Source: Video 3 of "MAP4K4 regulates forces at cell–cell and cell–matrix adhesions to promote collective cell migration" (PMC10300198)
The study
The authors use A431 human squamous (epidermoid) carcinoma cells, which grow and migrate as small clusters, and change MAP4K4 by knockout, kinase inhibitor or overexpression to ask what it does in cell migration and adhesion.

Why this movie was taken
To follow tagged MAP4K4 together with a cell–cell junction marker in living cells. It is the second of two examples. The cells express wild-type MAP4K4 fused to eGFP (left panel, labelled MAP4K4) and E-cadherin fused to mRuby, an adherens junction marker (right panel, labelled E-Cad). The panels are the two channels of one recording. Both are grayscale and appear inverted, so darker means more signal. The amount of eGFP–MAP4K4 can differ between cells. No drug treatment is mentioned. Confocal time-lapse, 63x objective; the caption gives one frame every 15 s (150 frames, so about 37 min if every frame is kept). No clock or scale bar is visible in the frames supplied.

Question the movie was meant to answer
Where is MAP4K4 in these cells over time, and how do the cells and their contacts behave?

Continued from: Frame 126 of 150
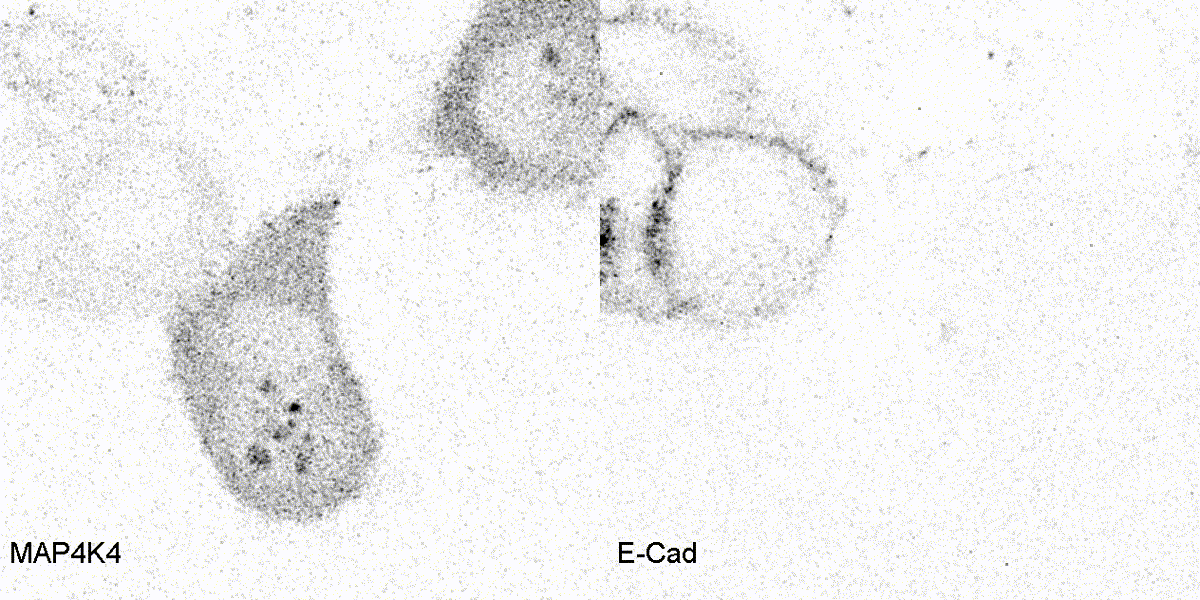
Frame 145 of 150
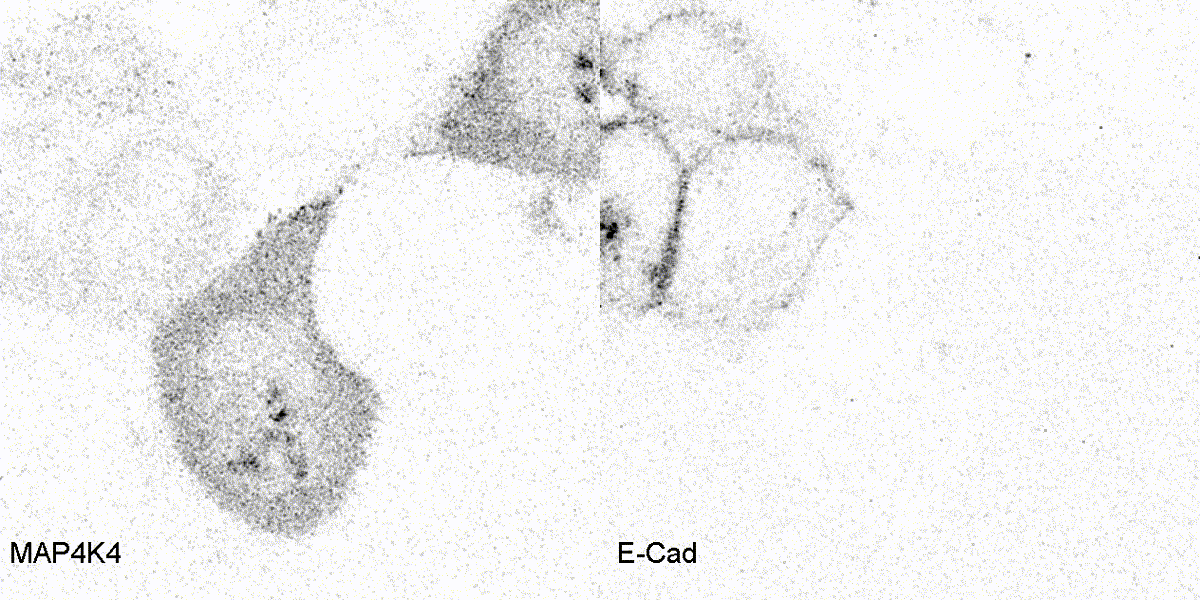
The MAP4K4-rich pair is again visibly linked. The upper cell's rounded underside flattens and its corner draws to a point, while the lower cell's tip lengthens; by the end a thin MAP4K4-bearing strand joins them above a smooth, deepening arc. This strengthens the case for a surviving tether under tension; in mammary carcinoma cells, thin E-cadherin-dependent tethers keep separating cells linked (PMC5862898). A faint E-cadherin fibre left by the departed neighbour lies along part of the arc until about 35 min, so that cell's membrane may contribute. The punctum carrying both markers disappears.

The lower cell also begins to peel from its low-MAP4K4 neighbour. From about 34 min a cleft opens from the tip downward along their contact, while the base stays attached. MAP4K4 puncta and short spikes appear in the cleft, beside a sharpening corner of the neighbour. They probably are contact membrane drawn into retraction fibres as the tip is pulled away. E-cadherin stays on the neighbour's edge. The MAP4K4 bodies in the lower cell change from round spots to elongated, chain-like groups, and the upper cell gains a second dense body.

The broad E-cadherin junction narrows into a straight line, from its upper end first, with its dense base thinning last. This reversal favours tilting or tension-dependent remodelling over lasting junction loss.

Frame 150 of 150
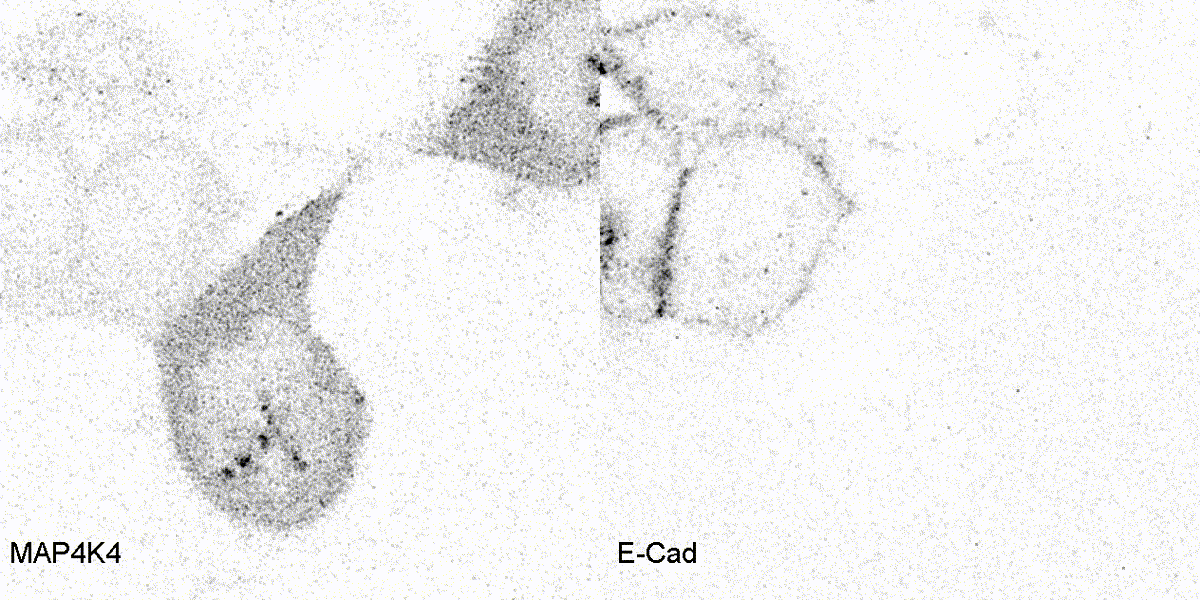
The MAP4K4-rich pair ends the movie linked only by faint strands. Over 75 s the lower cell's tip advances slightly while its bulging side corner draws in, as if contractility were moving the body toward the tip. The upper cell's corner blurs into fine fibres while its underside rounds. The link therefore survives, without evidence of a rebuilt junction.

A short rod carrying MAP4K4 and E-cadherin appears suddenly for about 30 s in the open space above the lower cell, well away from the line between the pair, then leaves a faint strand. It may be loose membrane swinging through focus, so the earlier double-labelled remnant need not have disappeared, but its position does not support a tether at the tip. The cleft between the tip and the low-MAP4K4 neighbour stays open, and the MAP4K4 spikes there reduce to one dense punctum, which fits retraction fibres better than stable adhesions.

Inside the lower cell, MAP4K4 resolves into beads along a branched chain, perhaps vesicles on a shared track or tubule.

The low-MAP4K4 neighbours keep a narrow, straight E-cadherin junction as one rounds its free side: their contact has remodelled throughout but held.

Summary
A431 cells in a cluster balance actomyosin pulling against adhesion to neighbours and substrate. Two MAP4K4-rich cells began joined across a bridge lined with MAP4K4 puncta. By about 7 min these had compacted into two dense spots, and by 13 min one remained. It faded as the cytoplasmic bridge parted at about 15 min, and the upper cell's neck drew back by 17 min. From 18 min the lower cell lined its contact with a low-MAP4K4, E-cadherin-bearing neighbour with MAP4K4 puncta. It then narrowed into a tip pointing toward its former partner (26 min) and began to peel from that neighbour from about 34 min. Faint strands still linked the pair at 37 min, so separation was never complete. Contraction against weakening contacts probably drove this, but force was not measured.

The low-MAP4K4 neighbours kept their thick E-cadherin junction throughout, although it bent, beaded, broadened and restraightened. Its signal ended weaker, through remodelling, focus or bleaching. The E-cadherin-rich neighbour bordered the upper MAP4K4 cell from the start, ruffled, slid a lobe along it (10–17 min), then withdrew from beneath it by about 29 min, leaving fibres. MAP4K4 bodies multiplied inside the lower cell from about 27 min.

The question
MAP4K4 is mostly cytoplasmic and weaker over probable nuclei, with puncta at the pair's contact (frames 1–58), at the contact between the lower cell and its E-cadherin-bearing neighbour (clearest frames 73–102), along retracting edges and tail (frames 69–88) and inside cells (frames 107–150). It is little or not enriched along the thick E-cadherin junction, where its expression is low. Contacts involving MAP4K4-rich cells shrink to strands, are vacated, or partly peel, while the junction between low-MAP4K4 cells holds. This fits MAP4K4 weakening adhesion, but cannot show cause: there are few contacts, uneven expression of both constructs and no control. MAP4K4 clusters coexist with tagged E-cadherin at the mixed contact for several minutes, so the movie does not show MAP4K4 stripping E-cadherin. Undetectable tagged E-cadherin at the pair's contact does not exclude the endogenous protein.

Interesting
1. After the pair parts, MAP4K4 puncta line up along the lower cell's E-cadherin-bearing contact (frames 73–102), and puncta and spikes lie in the cleft when it peels (frames 137–145). MAP4K4 may cluster at contacts under load. Confidence is good for the position and low for the cause. At the pair's contact the spot fades as the bridge parts, so leaving first is not shown; in the companion example, MAP4K4 streaks remain on the strands as cells separate. Tension or catenin markers, many separations and kinase-dead MAP4K4 would test it.

2. MAP4K4 bodies in the lower cell grow from one to several, then form a beaded, branched chain (frames 107–150). They could be endosomes on a track or tubule, or protein condensates. The change is clear, but its identity is not. Endosome and microtubule markers, nocodazole and an endogenously tagged kinase would help.

3. The low-MAP4K4 junction repeatedly bends and straightens without breaking (frames 28–150), perhaps through fluctuating tension on stable adhesion. Confidence is moderate for the shape changes and low for the cause, because tilt or focus could contribute. Myosin imaging, laser ablation and blebbistatin would test it.

